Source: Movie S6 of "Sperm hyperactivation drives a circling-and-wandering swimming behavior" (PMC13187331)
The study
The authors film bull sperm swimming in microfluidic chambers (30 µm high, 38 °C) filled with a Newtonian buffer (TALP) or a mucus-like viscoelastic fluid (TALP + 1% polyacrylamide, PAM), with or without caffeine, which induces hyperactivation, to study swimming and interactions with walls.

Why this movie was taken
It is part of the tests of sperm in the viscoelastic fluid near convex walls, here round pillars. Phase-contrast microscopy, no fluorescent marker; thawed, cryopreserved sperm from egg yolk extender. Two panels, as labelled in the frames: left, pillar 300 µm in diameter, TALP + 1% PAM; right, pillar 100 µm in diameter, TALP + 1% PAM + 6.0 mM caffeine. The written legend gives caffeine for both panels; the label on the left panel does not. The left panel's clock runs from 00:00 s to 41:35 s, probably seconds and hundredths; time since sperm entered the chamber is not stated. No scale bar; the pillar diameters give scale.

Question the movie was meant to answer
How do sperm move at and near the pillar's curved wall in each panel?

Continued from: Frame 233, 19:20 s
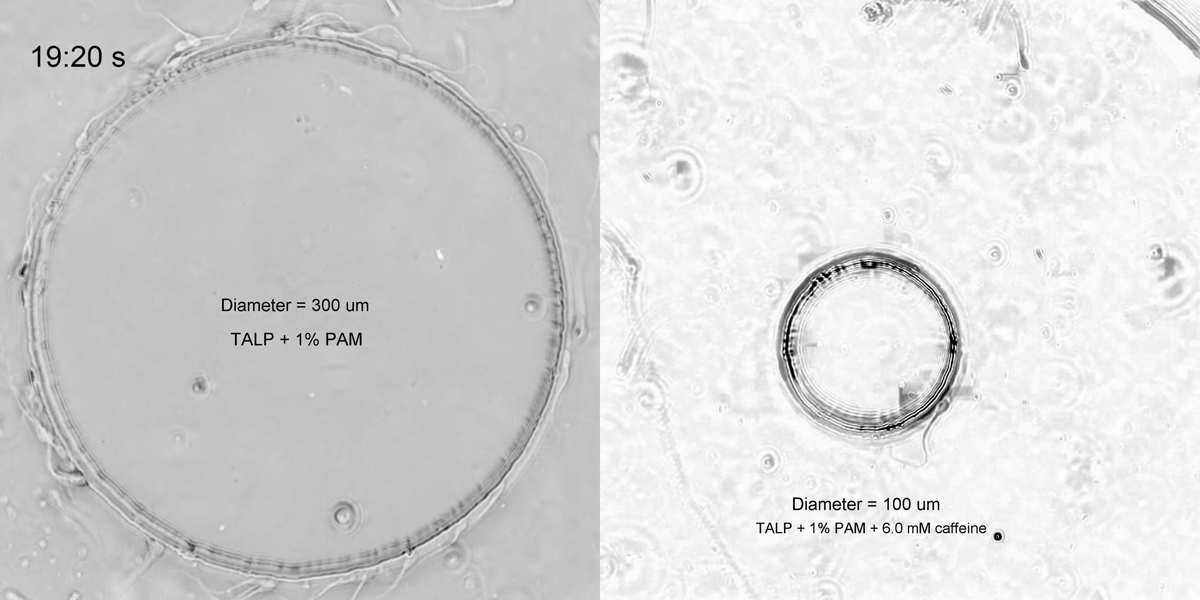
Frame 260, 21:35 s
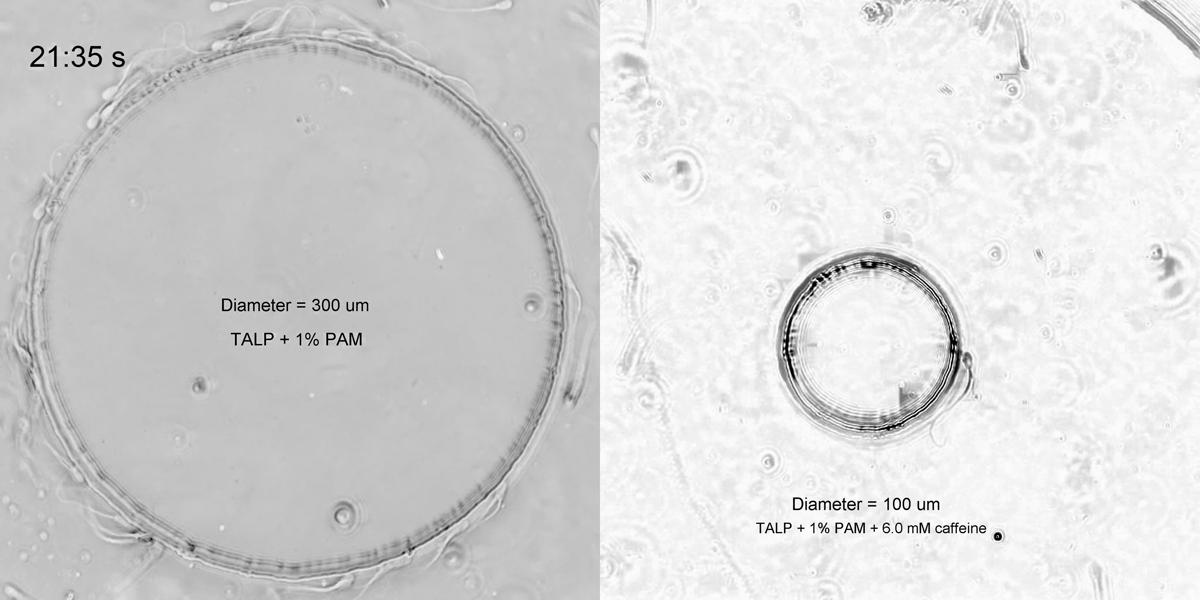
The sperm at the 100 µm pillar stays bound to the curve by repeatedly steering back toward it. It barely advances at first, with its head turned into the wall, then resumes counterclockwise travel, covering just over 30° (about 32 µm) and recovering the pace it had before slowing. Its head centre stays about 4–5 µm out, even as the head alternates between tangential or slightly outward and wallward. The brief stall probably reflects pushing against the wall before the next bends redirect thrust along it. The flagellum still passes between distal hooks and broad arches; caffeine's contribution remains unresolved.

At the 300 µm pillar, one clockwise sperm descends the right flank by about 35–40 µm while its gap widens from roughly 7 to 14 µm, then narrows to 11. It can thus turn inward without steady head contact. Other clockwise cells run along the rim itself through the upper and left flanks, against counterclockwise traffic that advances by a similar distance. Wall following therefore does not require one handedness.

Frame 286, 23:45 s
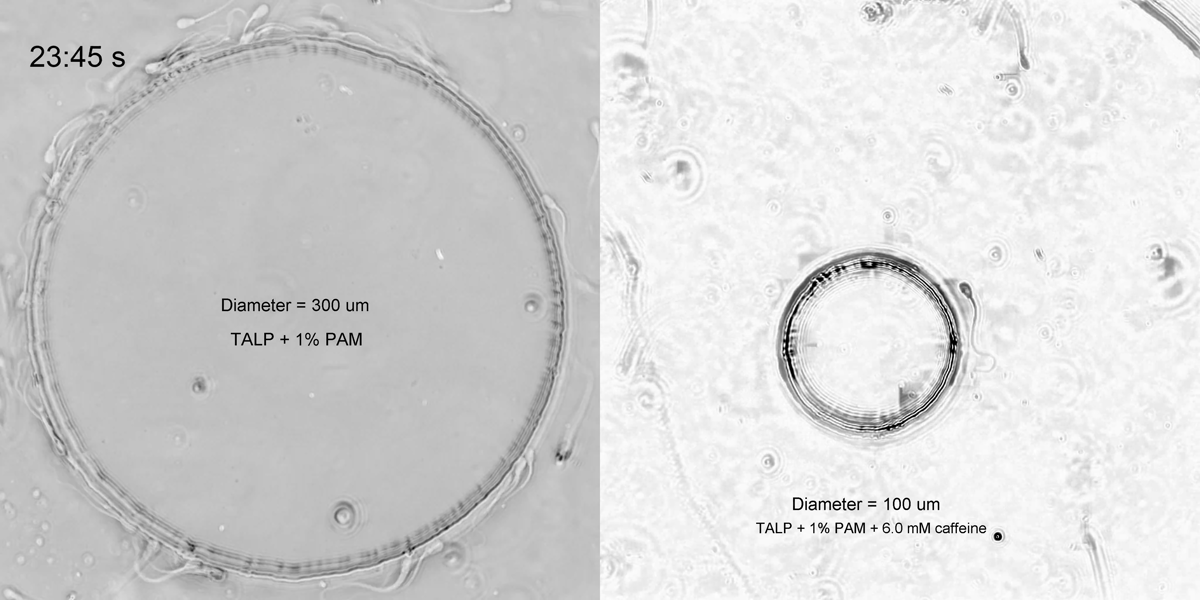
The sperm at the 100 µm pillar is again easing off the wall while still curving. It travels about 38 µm, faster than over the last interval, and its path bends almost as much as the wall beneath it, nearly 40°. Even so, a slight outward heading carries its head centre from about 5 to 11 µm out. Midway a broad flagellar arch swings the head wallward, but the gap still grows as the flagellum returns to an S. Less pushing against the wall may free it to swim faster. It recovered from a wider gap earlier, and its path keeps bending inward, so this is not yet escape.

At the 300 µm pillar, the outer clockwise sperm on the right flank first drifts from about 11 to 20 µm, then holds that gap as its head rotates inward, again without head contact. On the left and lower-left flanks, overlapping sperm keep moving counterclockwise with heads at the rim, one advancing about 40 µm, while clockwise cells still pass along the upper flanks.

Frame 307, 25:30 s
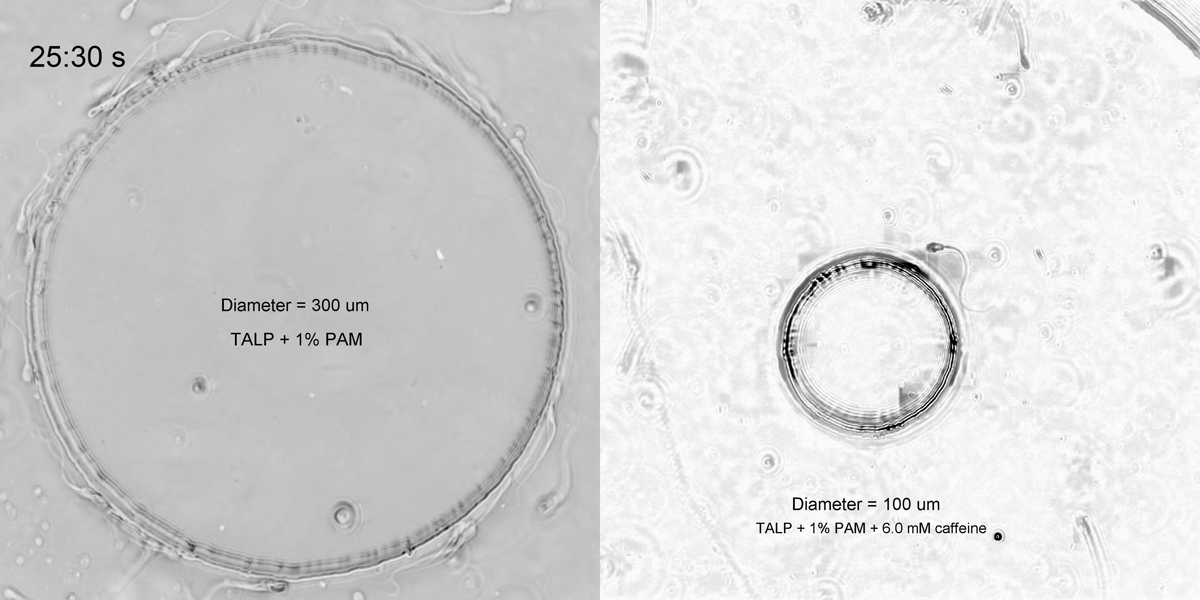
The sperm at the 100 µm pillar steers inward at about the rate of the curve, so its drift slows without being reversed. It covers about 30 µm as the wall beneath turns about 27°, yet the gap widens only from about 11 to 14 µm, with brief outward swings to about 16. By the end a deep flagellar bend has again swung the head wallward, but one such swing may be yaw and does not yet show a return. With the head off the wall throughout, asymmetric beating, perhaps helped by fluid coupling, probably supplies the turning; caffeine's share remains unresolved.

At the 300 µm pillar, the outer clockwise sperm travels roughly 30 µm farther while its gap widens from about 20 to nearly 30 µm, then levels as its path bends inward. Its path curves the same way as the pillar but more gently, so its association is loose. At the rim itself, counterclockwise and clockwise cells continue to cross, and one counterclockwise sperm at the upper left advances about 40 µm close to the wall.

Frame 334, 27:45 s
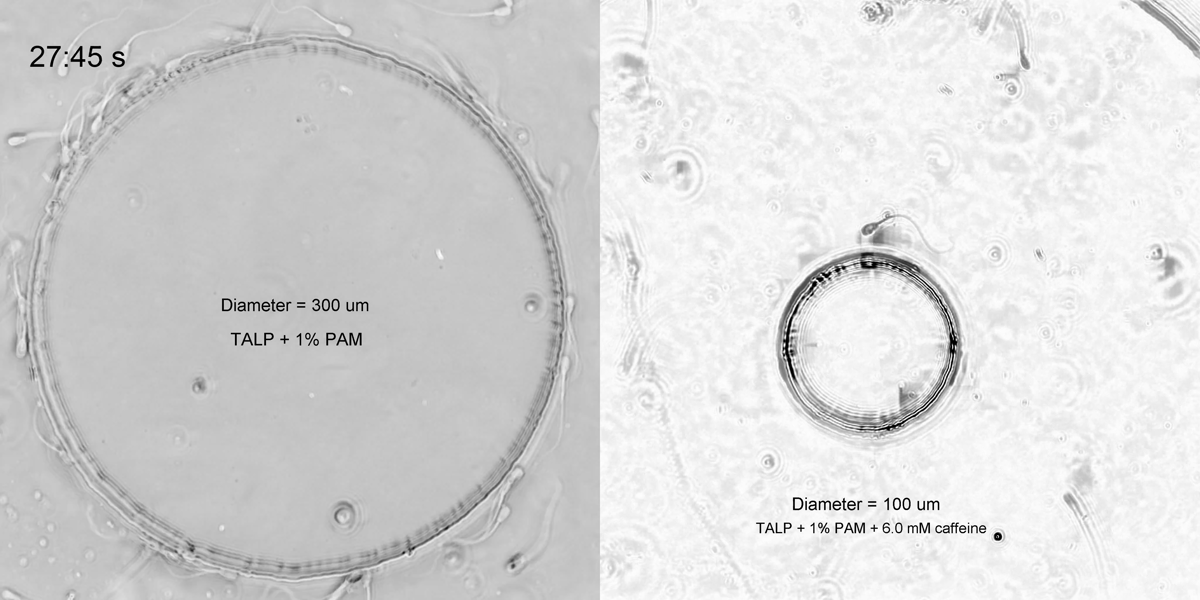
The sperm at the 100 µm pillar now turns inward as fast as the wall curves, so the drift of recent intervals has stopped without a return to contact. Its gap stays near 14 µm, swinging between about 13 and 16 µm as the head tilts outward and back. Overall it circles about 35° (38 µm) at its earlier pace. Its flagellum shifts from an S with a distal hook to a high arch that tips the head wallward, so asymmetric bending probably supplies the turn. Caffeine's share stays unresolved.

At the 300 µm pillar, retention is again incomplete. A counterclockwise sperm at the upper left peels away, reaching about 20 µm midway and 30 µm by the end, its head alternating dark and bright, probably by rolling. Near the top, a free sperm swims in from about 16 to 3 µm and skirts the rim clockwise, so cells still arrive as others go. The outer clockwise sperm is nearly 40 µm off; its path still bends inward, too far out for that to suggest capture.

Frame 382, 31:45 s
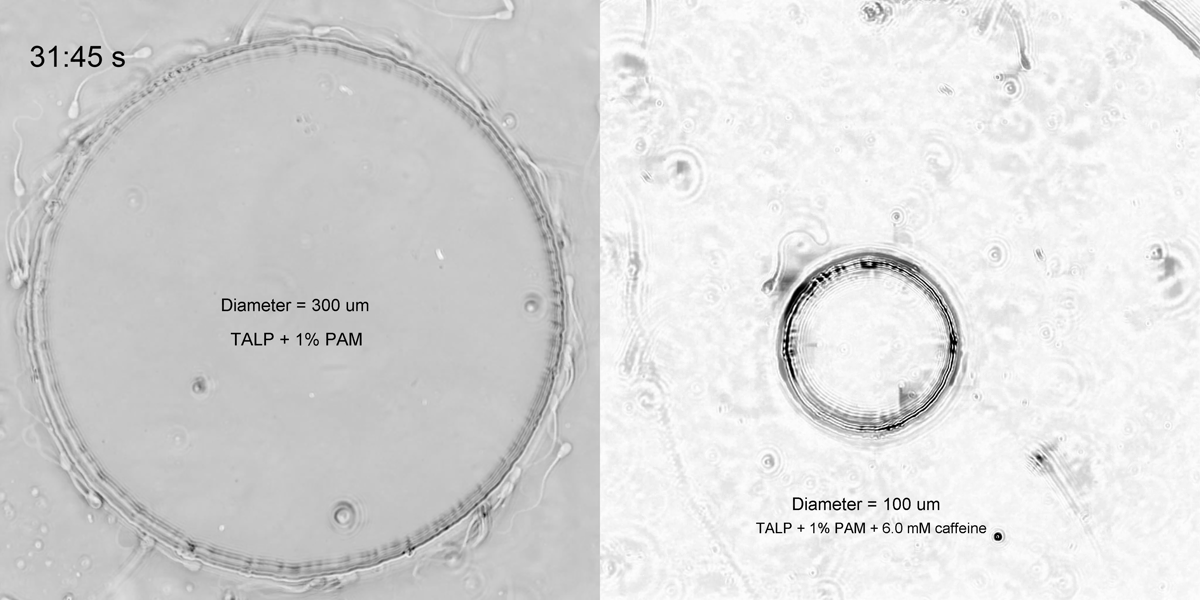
The sperm at the 100 µm pillar now orbits without head contact, turning inward about as fast as the wall curves. It travels about 60° counterclockwise (nearly 70 µm) at its previous average pace, while its head centre stays about 13–17 µm from the rim. The head goes from tangential to steeply wallward and back as the flagellum shifts between an S and deep arches, so turning persists across changes in bend. Its asymmetric beat probably sets a path curvature that happens to suit this pillar, with fluid coupling possibly helping; caffeine's share stays unresolved. A second, out-of-focus sperm appears to swim toward this pillar by about 30 µm, but remains far off.

At the 300 µm pillar, the sperm that peeled away at the upper left leaves the field, and so does the outer clockwise sperm at the lower right. The sperm that had skirted the top clockwise bends to its own left and departs after barely touching, and another now swims in along a similar path. On the upper left flank, a counterclockwise sperm closes from about 34 to 17 µm. Geometry alone could explain that approach.

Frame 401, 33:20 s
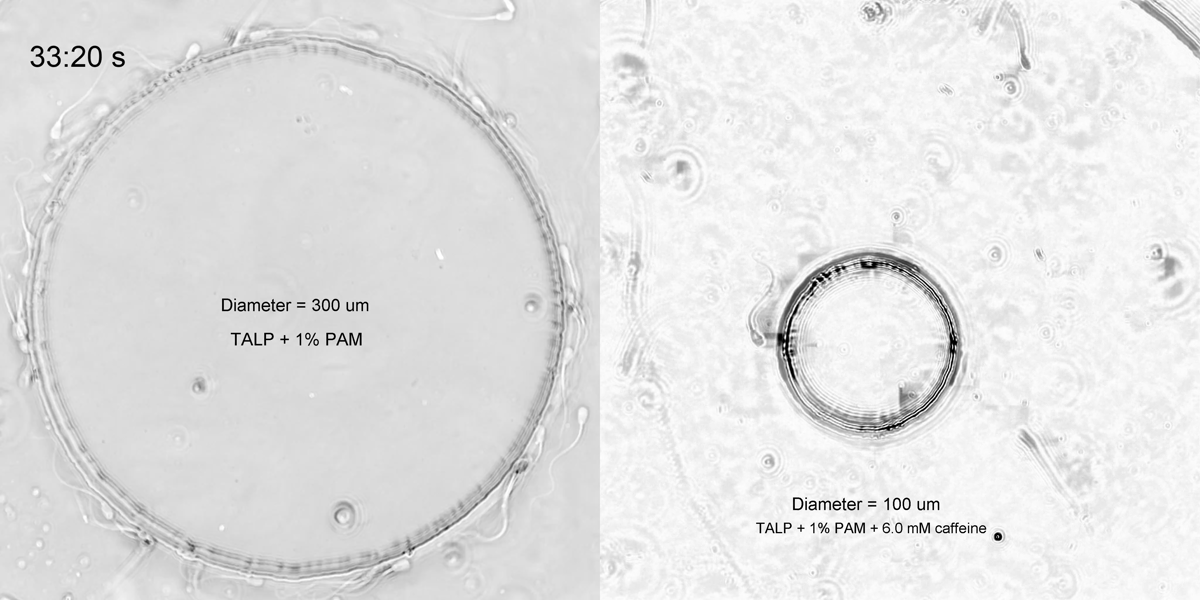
The sperm at the 100 µm pillar keeps orbiting without head contact, and its inward turning now slightly exceeds the wall's curvature. It travels nearly 30° counterclockwise (about 30 µm), at a similar or slightly faster pace than before, as its gap falls from about 15 to 12 µm. Successive bends pass down the flagellum, and the head swings from tangential or outward to steeply wallward, so some of this approach may be yaw. A small steering bias summed over many beats probably keeps it within a narrow band of distances; fluid coupling and caffeine still cannot be separated. The out-of-focus sperm swims about 14 µm closer, remaining roughly 50 µm off.

At the 300 µm pillar, a sperm on the lower right flank advances about 25 µm counterclockwise, its gap nearly constant at 18–20 µm. At the upper left, one counterclockwise sperm closes from about 17 to 4 µm and reaches the rim, a likely capture, while another holds near 14 µm, again following without head contact. A clockwise newcomer near the top also touches the rim, its head swinging left, so arrival occurs from both directions.

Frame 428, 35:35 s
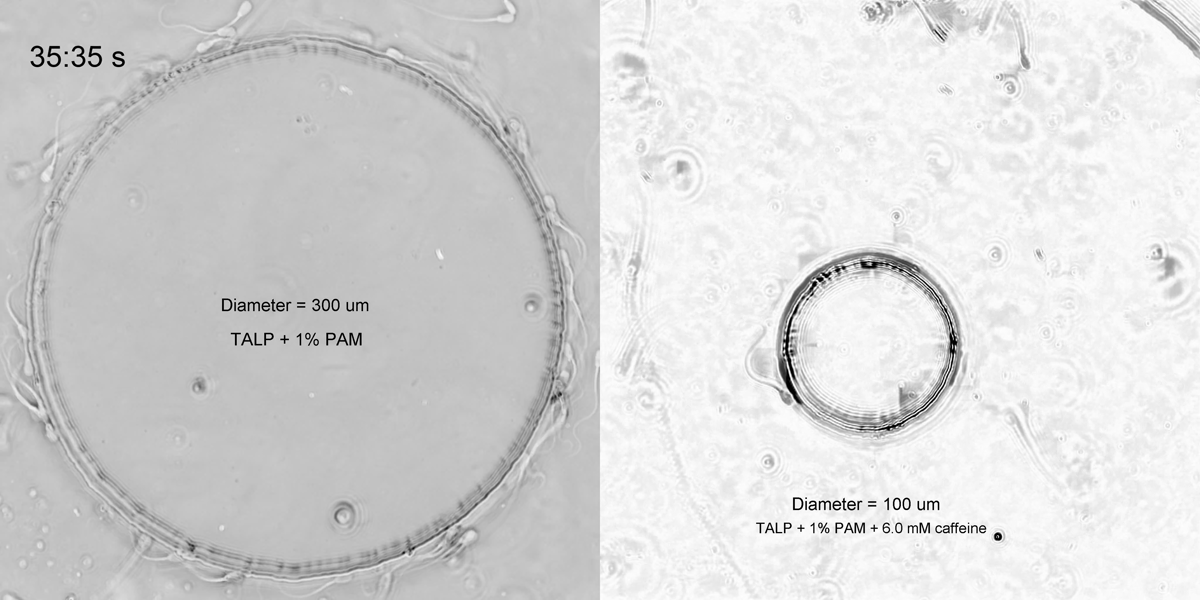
The sperm at the 100 µm pillar has steered back to the tight wall for a second time. It circles about 35° counterclockwise (roughly 38 µm) while its head centre closes from about 12 to 5 µm, so the head tip is probably at or nearly at the rim. The approach outlasts several head swings as the flagellum shifts between S-shapes and outward arches, so it is not yaw alone. Its average pace drops slightly, as before near the wall, probably from drag or pushing. Repeated loss and recovery fits the sperm's own curved path, corrected a little by the wall; caffeine's share stays unresolved. The out-of-focus sperm closes to about 35 µm.

At the 300 µm pillar, overlapping sperm on the lower right flank advance about 45 µm counterclockwise with heads at the rim and flagella spreading and converging. Bull sperm are known to form dynamic clusters in viscoelastic fluid [PMC9535079], but sharing this wall could also gather them. Near the top, the clockwise newcomer swings left and moves out to about 17 µm after touching the rim, while a second follows it in to about 5 µm. The outer lower-right cell reaches the field edge, so its fate is unknown.

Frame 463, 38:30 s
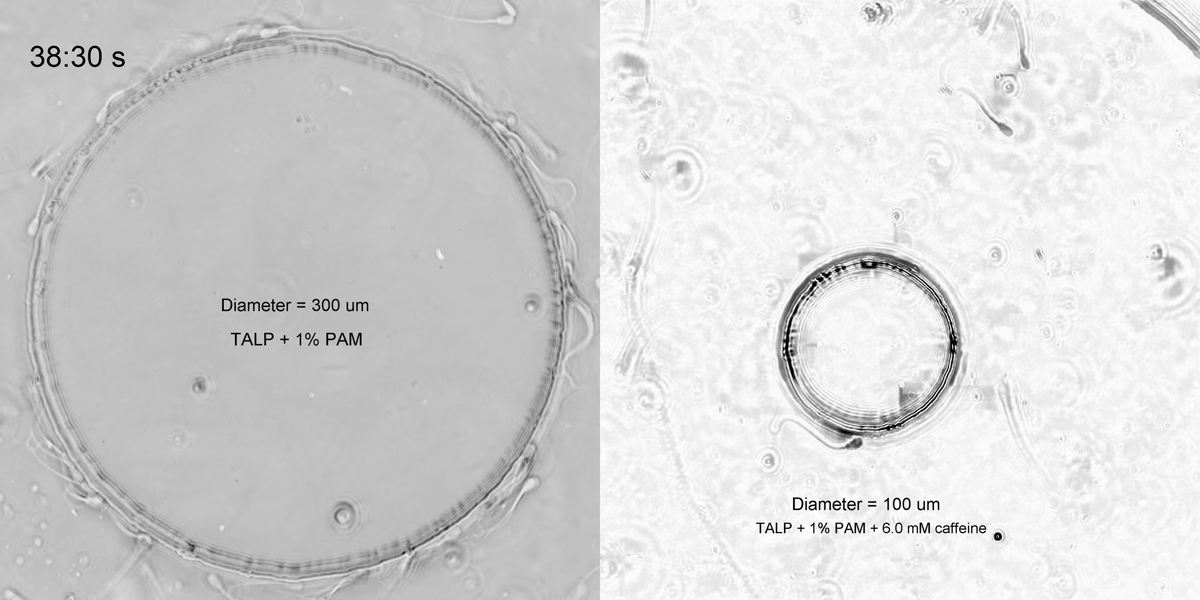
The sperm at the 100 µm pillar holds its second wall association, turning inward at just the rate needed to follow the tight curve. It travels nearly 50° counterclockwise (about 46 µm) at close to its previous average pace, with its head centre a steady 5–7 µm out. Progress pulses as the head tips into the wall and the flagellum hooks, then opens into a longer S. Its pace is faster than in the first association, so touching the wall need not slow it much.

Another sperm in this panel swims freely past at 90 µm or more from the rim. From 36:05 it covers about 48 µm, against about 40 µm for the circling cell, though individual cells differ. Its path bends some 15–20° to its left, the same handedness as the circling cell, with no wall near it. Intrinsic asymmetry therefore probably supplies part of the turning at the pillar too. The out-of-focus sperm closes to about 27 µm.

At the 300 µm pillar, overlapping sperm climb the right flank counterclockwise by about 55–60 µm, their flagella bulging outward while their heads stay at the rim. Clockwise cells descend through them.

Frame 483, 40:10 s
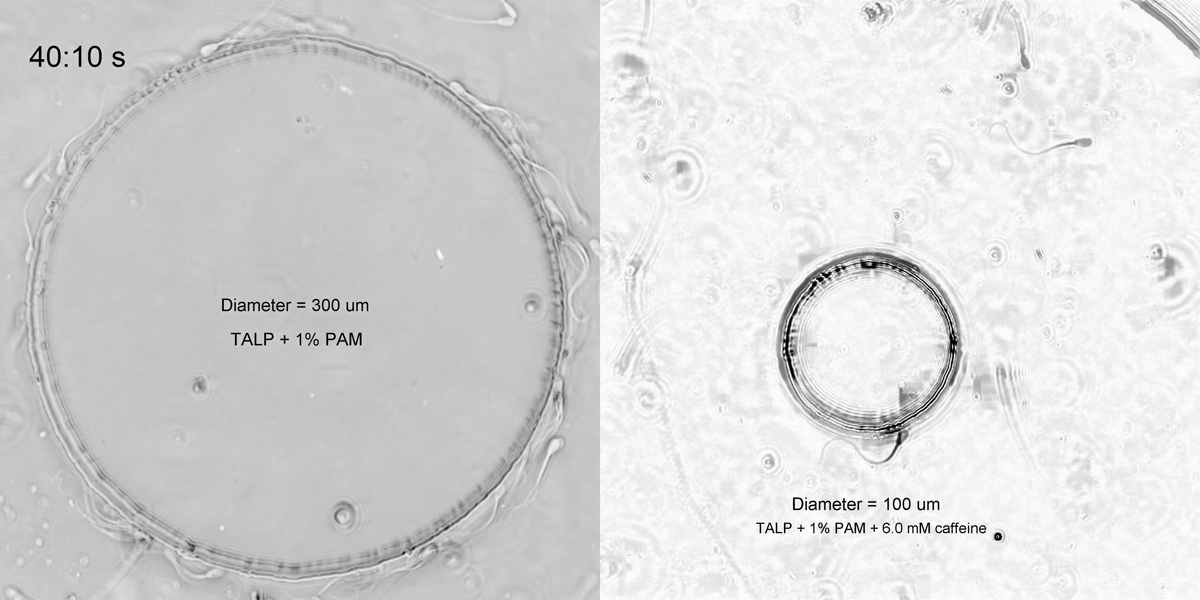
The sperm at the 100 µm pillar stays coupled to the tight wall, circling in steps. It covers 25–30° counterclockwise (about 27 µm) with its head centre roughly 4–7 µm out. It gains least ground when an outward flagellar arch tips its head steeply into the wall, and moves fastest between these swings as the head levels. Similar pulsing accompanied its contact-free orbit, so ordinary beat-linked yaw probably explains most of it rather than pressing against the wall.

The free sperm swims about 43 µm in the same time, so it is the faster cell, although individual differences may matter as much as any wall cost. Its path bends another 25–30° counterclockwise, away from the pillar. Turning of this kind with no wall nearby strengthens the case that the circling cell's curvature is largely its own. Caffeine's share stays unresolved.

At the 300 µm pillar, a sperm on the lower right flank advances about 25 µm counterclockwise, its gap near 13–15 µm, while neighbours still crowd the rim and clockwise cells pass among them.

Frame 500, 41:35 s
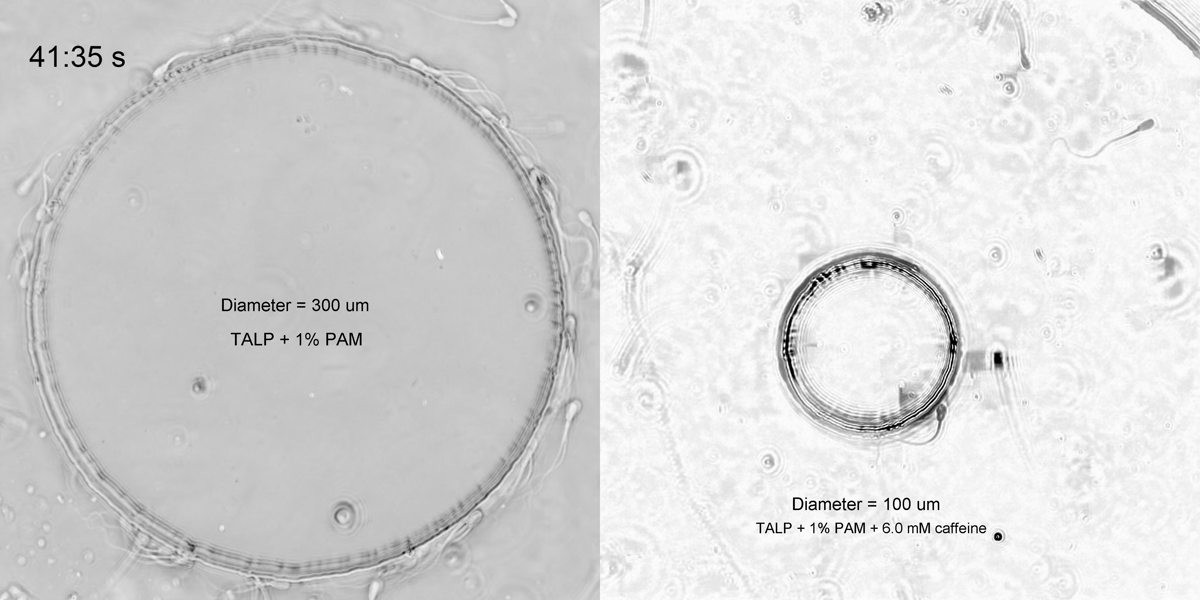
The sperm at the 100 µm pillar finishes the movie still steering around the tight wall. It covers nearly 30° counterclockwise (about 25–27 µm), slightly faster than over the last interval, with its head centre about 3–5 µm out. It still advances in steps that follow the beat, quick while the head lies level and slow as the flagellum arches and tips the head wallward.

The free sperm swims about 38 µm, and its path bends counterclockwise by a further 25° or so. Some of that may be yaw, but the repeated turn far from any wall supports intrinsic curvature. The out-of-focus sperm moves slowly roughly parallel to the wall, about 20 µm off, so capture is not shown.

At the 300 µm pillar, a lower-right sperm advances about 22 µm counterclockwise, its gap steady near 13–15 µm, and opposing cells still share the rim. Both curvatures can therefore accompany guided swimming, imperfectly and without constant contact. Sperm probably stay best when the pillar lies on the side toward which they already turn. Caffeine's effect and sustained hyperactivation remain unproven.

